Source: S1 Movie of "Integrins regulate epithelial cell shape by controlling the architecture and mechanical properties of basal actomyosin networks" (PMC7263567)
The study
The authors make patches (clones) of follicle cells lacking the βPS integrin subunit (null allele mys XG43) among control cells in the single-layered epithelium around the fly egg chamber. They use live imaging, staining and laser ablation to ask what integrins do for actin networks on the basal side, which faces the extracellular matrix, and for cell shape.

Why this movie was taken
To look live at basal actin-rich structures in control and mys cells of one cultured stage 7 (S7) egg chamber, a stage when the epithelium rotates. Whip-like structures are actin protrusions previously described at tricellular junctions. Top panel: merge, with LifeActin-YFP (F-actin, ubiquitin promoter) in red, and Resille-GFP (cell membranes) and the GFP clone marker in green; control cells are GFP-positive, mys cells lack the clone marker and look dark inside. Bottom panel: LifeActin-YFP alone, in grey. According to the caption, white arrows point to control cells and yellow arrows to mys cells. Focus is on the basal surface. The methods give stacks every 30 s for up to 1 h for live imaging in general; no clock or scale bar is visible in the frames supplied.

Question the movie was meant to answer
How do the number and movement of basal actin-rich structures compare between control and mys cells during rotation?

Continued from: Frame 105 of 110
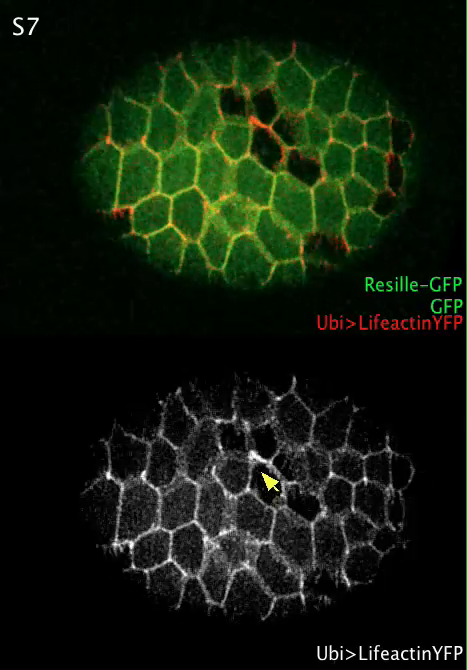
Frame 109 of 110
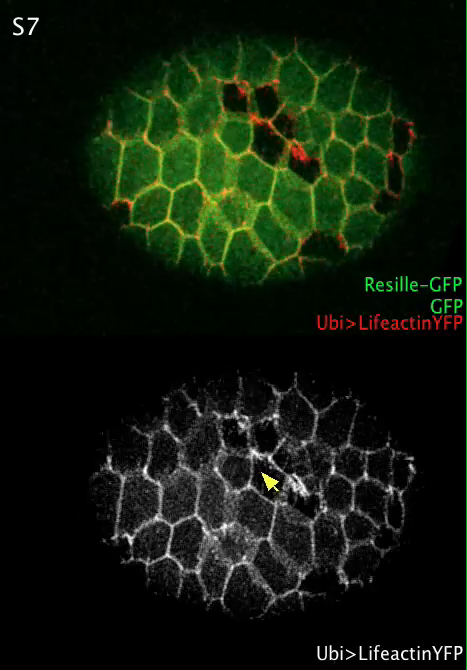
The mys cell beside the arrowed one launches a new bout of whip assembly as the arrowed corner quietens. Its interior starts almost empty, then a small hooked piece appears at its upper border. Within one frame this gives way to a few upright rods, which lengthen and splay, then lean over into a dense, slanted parallel stack. Growth from the border followed by tilting fits polymerisation from rooted ends with mobile tips. In the arrowed cell, the thick bar shortens to a knot with brief stubby projections, probably as disassembly outpaces growth.

An upper mys cell also gathers curled actin at one corner, while the trailing-margin cell loses much of its rod array, so bouts stay unsynchronised to the end. Control cells show mainly junctional accumulations and no comparable stack, again supporting more frequent assembly without βPS.

Central mys and control cells advance together by about a tenth to a fifth of a cell width. The far-margin mys cells barely move, but neither do their control neighbours, so this is another swing of the chamber and not a mys lag.

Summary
The follicle cells crawl together over the basement membrane, rotating the egg chamber, while actin whips form and turn over on their basal side. Integrins containing βPS normally link this actin to the matrix. The movie shows no clock; at the stated 30 s interval its 109 usable images (the last is blank) would last about 54 min.

Control and mys cells advanced together by about four cell widths, with no lasting mys lag. Rotation slowed in both, from about 0.06 to 0.03 cell width per frame, and the chamber swung a little, so one end or the other briefly led (frames 14–18, 33–38, 42–47, 68–81). Control cells mostly kept one or a few short, tilting rods at junctions, fewer in later frames. Mys cells repeatedly built crowded arrays. One patch made fans around frames 14–23 and went quiet by frames 33–38. A corner at the arrow then cycled through growth and collapse (frames 42–61), peaked as a comb near frame 75, collapsed by frame 81 and restarted by frame 89. A neighbouring mys cell built a dense stack at frame 109. Bouts were mostly unsynchronised. Without βPS anchorage, whip assembly is probably less restrained.

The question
Yes for number, only partly for movement. Away from cell borders, mys cells carried about three times as many basal actin structures as control cells (about 1.6 against 0.5 per cell per frame), and three or more appeared in about 22% of mys cell views but 3% of control views. The excess is intermittent: mys interiors also empty (frames 28–38). Some combs, as at frames 45–49, overlie a mys-control border and cannot be assigned to either cell.

Whips move in both genotypes, tilting, lengthening and disappearing. Mys rods also splay, gather and swing more conspicuously, but I did not track single rods and cannot say they move faster. Rotation continues with mys cells carried along.

This is one egg chamber with about a dozen mutant cells, a curved surface and probable focal changes. Only mys cells are arrowed in the frames supplied, so the control comparison is mine.

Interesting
1. Whip assembly recurs at one mys corner (frames 42–105). A persistent nucleation site could outlast each array. I am moderately confident about recurrence, not mechanism. Tracking rods with tagged Ena or Diaphanous would test whether an assembly factor stays there between bouts.

2. Rods in mys cells gather at the border facing the direction of travel and point rearward (frames 75 and 81): about half of the bright interior actin lies in the front third of the cell, while in control cells it leans to the rear, though slanted side walls may contribute. In normal follicle cells, the Ena-rich tips of leading-edge filopodia sit just across from Fat2 in the cell ahead [PMC9576270]. Whip polarity might therefore survive βPS loss, but I am unsure which cell owns each rod. LifeActin in scattered single cells, with Fat2 marked, would resolve this.

3. Small mys groups keep pace with control cells, although depleting βPS in follicle cell clones is reported to impair rotation [PMC5507772]. Adhesion probably lets neighbours carry these few cells, although residual matrix adhesion could contribute. I am confident they do not lag locally, but cannot tell whether they help slow the whole chamber; imaging or culture could do that too. Comparing rotation speed across clone sizes, and weakening E-cadherin around mys cells, would test it.

